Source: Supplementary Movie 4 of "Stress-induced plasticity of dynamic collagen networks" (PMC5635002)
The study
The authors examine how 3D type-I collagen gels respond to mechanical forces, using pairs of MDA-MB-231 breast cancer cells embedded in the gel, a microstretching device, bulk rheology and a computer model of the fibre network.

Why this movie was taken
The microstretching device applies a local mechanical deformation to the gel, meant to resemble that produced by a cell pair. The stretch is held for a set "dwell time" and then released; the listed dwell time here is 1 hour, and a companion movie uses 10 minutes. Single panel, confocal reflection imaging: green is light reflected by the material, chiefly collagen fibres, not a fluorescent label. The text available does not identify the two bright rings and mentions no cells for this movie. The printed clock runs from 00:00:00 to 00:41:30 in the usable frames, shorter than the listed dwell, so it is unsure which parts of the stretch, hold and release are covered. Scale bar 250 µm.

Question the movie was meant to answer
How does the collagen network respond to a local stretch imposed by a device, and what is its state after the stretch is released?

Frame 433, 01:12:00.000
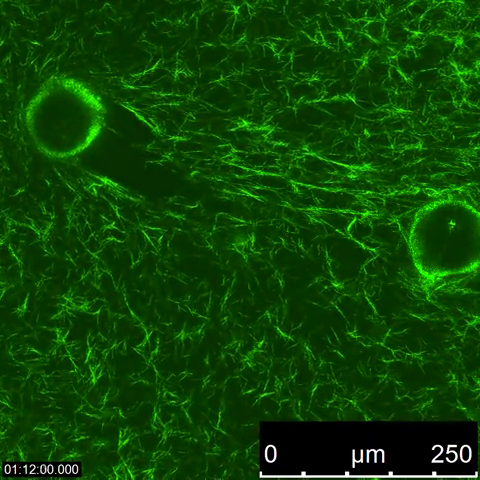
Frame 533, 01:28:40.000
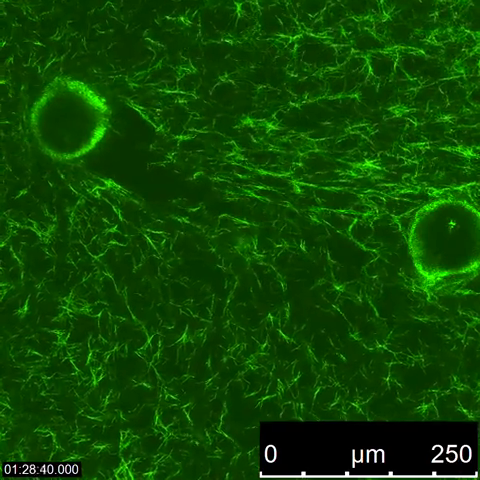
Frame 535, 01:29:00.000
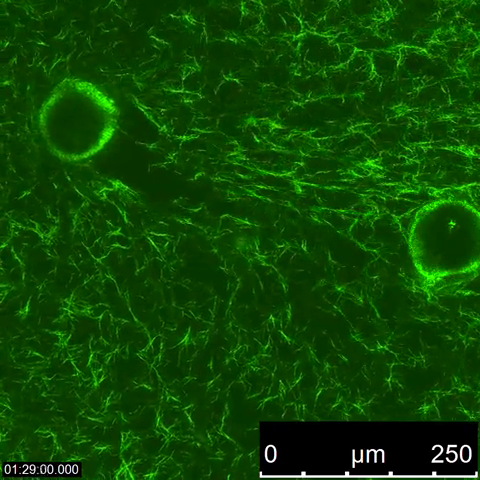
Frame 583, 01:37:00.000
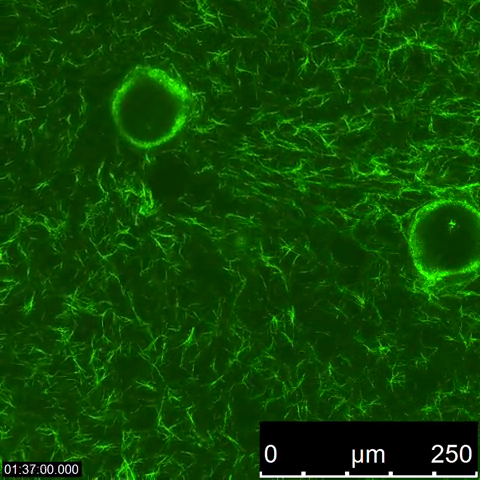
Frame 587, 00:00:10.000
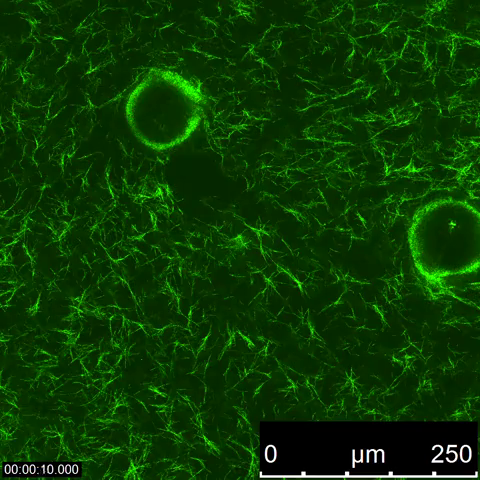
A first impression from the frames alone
A taut fibre bundle folds into a compact curl early in release and stays folded. Seen: the flank fibres are straight and oblique under load. By frame 549 they have become a tight hook-like curl, which persists to frame 583. Before stretch the same place held only a loose cluster. Established: collagen fibres carry tension but buckle under compression. Inference: the bundle lengthened by internal sliding during the stretch, so its rest length no longer fitted when its ends came together. The fold would then be a visible local marker of plastic lengthening. A direct push or sideways drag by the returning probe could also fold it.

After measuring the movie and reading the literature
Collagen beside a returning needle folds up
When a needle that has stretched a collagen gel moves back, the fibres beside it crumple into a small hook; this happened in both stretch cycles of one gel patch, after a short and a long hold, but whether the fold lasts or shows permanently lengthened fibres cannot be told from single optical slices.

The tests that would decide the cause cannot be run here: there is no 3D fibre length, no complete return in a matched slice, and no pair of equal stretches with different holds.

What is seen is one fibre cluster, in one gel patch, folding in 2 of 2 stretch-release cycles. One needle is pulled left, held and brought back. Beside it the cluster is drawn into an oblique band, then on return shortens, bends and becomes a hook. Match to the final hook rises from 0.38 at frame 535 to 0.82 at 547 and 0.97 at 561, with no sudden field jump. The fold is mostly made with about 40% of the displacement left.

'Stays folded' is weaker. The movie ends with the needle about 16 µm from its start, and start and end frames show poorly matched sections (0.10-0.54). The second half of the file replays the first.

Supplementary Movie 3 shows the same patch with a 10-minute dwell and smaller pull. The fold forms again. At frame 200, with the needle still, the whole field changes in one 10-second frame; hook match falls from 0.92 to 0.74 and match to the loose starting cluster rises from 0.68 to 0.84. I infer a refocus, which would mean that folded and loose views lie in neighbouring slices. Against this, the lower-left field matches the first frame less well afterwards (0.87 to 0.77), so a gel slip remains possible.

The simplest account is that collagen, soft in compression, buckles as the needle returns. The return path is about 20 µm lower than the outward path in mid-course in Movie 4, so a sideways push may help. One measurement favours lasting change: at nearly the same needle position, hook match is 0.47 going out and 0.92 coming back. That fits permanent lengthening, but also merging, earlier sideways drag, or a different slice. The first reader's mechanism is therefore possible and untested. Their refuting condition, the same curl after a very brief hold, is only approached by a 10-minute hold with a slow ramp.

The fold is visible but unmarked in Supplementary Fig. 5 C3, and the paper already calls fibre lengthening likely. Local stretching that fails to reverse, with bending-dominated unloading, was published earlier (PMC2691583). What remains is a small example and a caution: in Movie 4 the before and after frames match neither in slice nor quite in needle position.

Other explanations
A. Permanent lengthening by internal sliding, leaving slack (first reader). For: out/back difference at matched needle position (0.47 against 0.92); the paper calls lengthening likely; Movie 4's hook looks tighter after the longer hold. Against: the fold also forms after the short dwell; dwell, stretch size, path and history vary together; length was not measurable. About 20% as main cause, 40% as contributor.
B. Sideways push or drag by the returning needle. For: at x about -50 px the needle is about 18 px (20 µm) lower on return in Movie 4 (-4 out, +14 back) and about 11 px lower in Movie 3 (+20, +31), nearer the cluster. Against: no contact seen; in Movie 4 the paths meet again by x -14 while the hook remains (0.92). About 45% as contributor; overlaps the best reading.
C. Focus change alone. For: the Movie 3 jump; unmatched sections. Against: smooth fold growth in Movie 4 with no jump. About 8% for the fold itself; about 50% for much of the contrast with frame 1.
D. Fibre merging holding the fold shut (the paper's merging events). Untested. About 10%.

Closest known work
Nearest opened: PMC2691583. Collagen gels stretched locally between capillary tips and returned; uncrosslinked gels never recover above about 10% strain, and unloading is dominated by fibre bending. Left as new: only that one named cluster can be followed folding beside the probe, in one gel.
PMC7612859 (opened): cites single-fibre lengthening, buckling and weak-crosslink turnover as the cause of delayed stiffening; bulk rheology; primary paper not found in my searches.
PMC6868165 (opened): buckling and crosslink rupture give lasting densification after compression; whole gel.
PMC11244807 (opened): model of fibre buckling collapse; simulation.
PMC5635002 (source, opened): lengthening discussed, fold not described.
PMC6472805 (abstract only): irreversible remodelling by cell forces.

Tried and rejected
Contour length by optical flow: points slid off the hook and backward tracking crosses a section change, so 38 px (before) and 55 px (stretched) cannot test lengthening. Second half of the file as a repeat: it is a replay. First Movie 3 needle track hit its search limit; redone. Loss of the hook at Movie 3 frame 200 as mechanical unfolding: less likely than refocus, not excluded. Searching Movie 4 for a similar jump: none. Movie order: Movie 3's last frame matches Movie 4's first slightly better than Movie 3's first does (lower left 0.875 against 0.80); suggestive only.

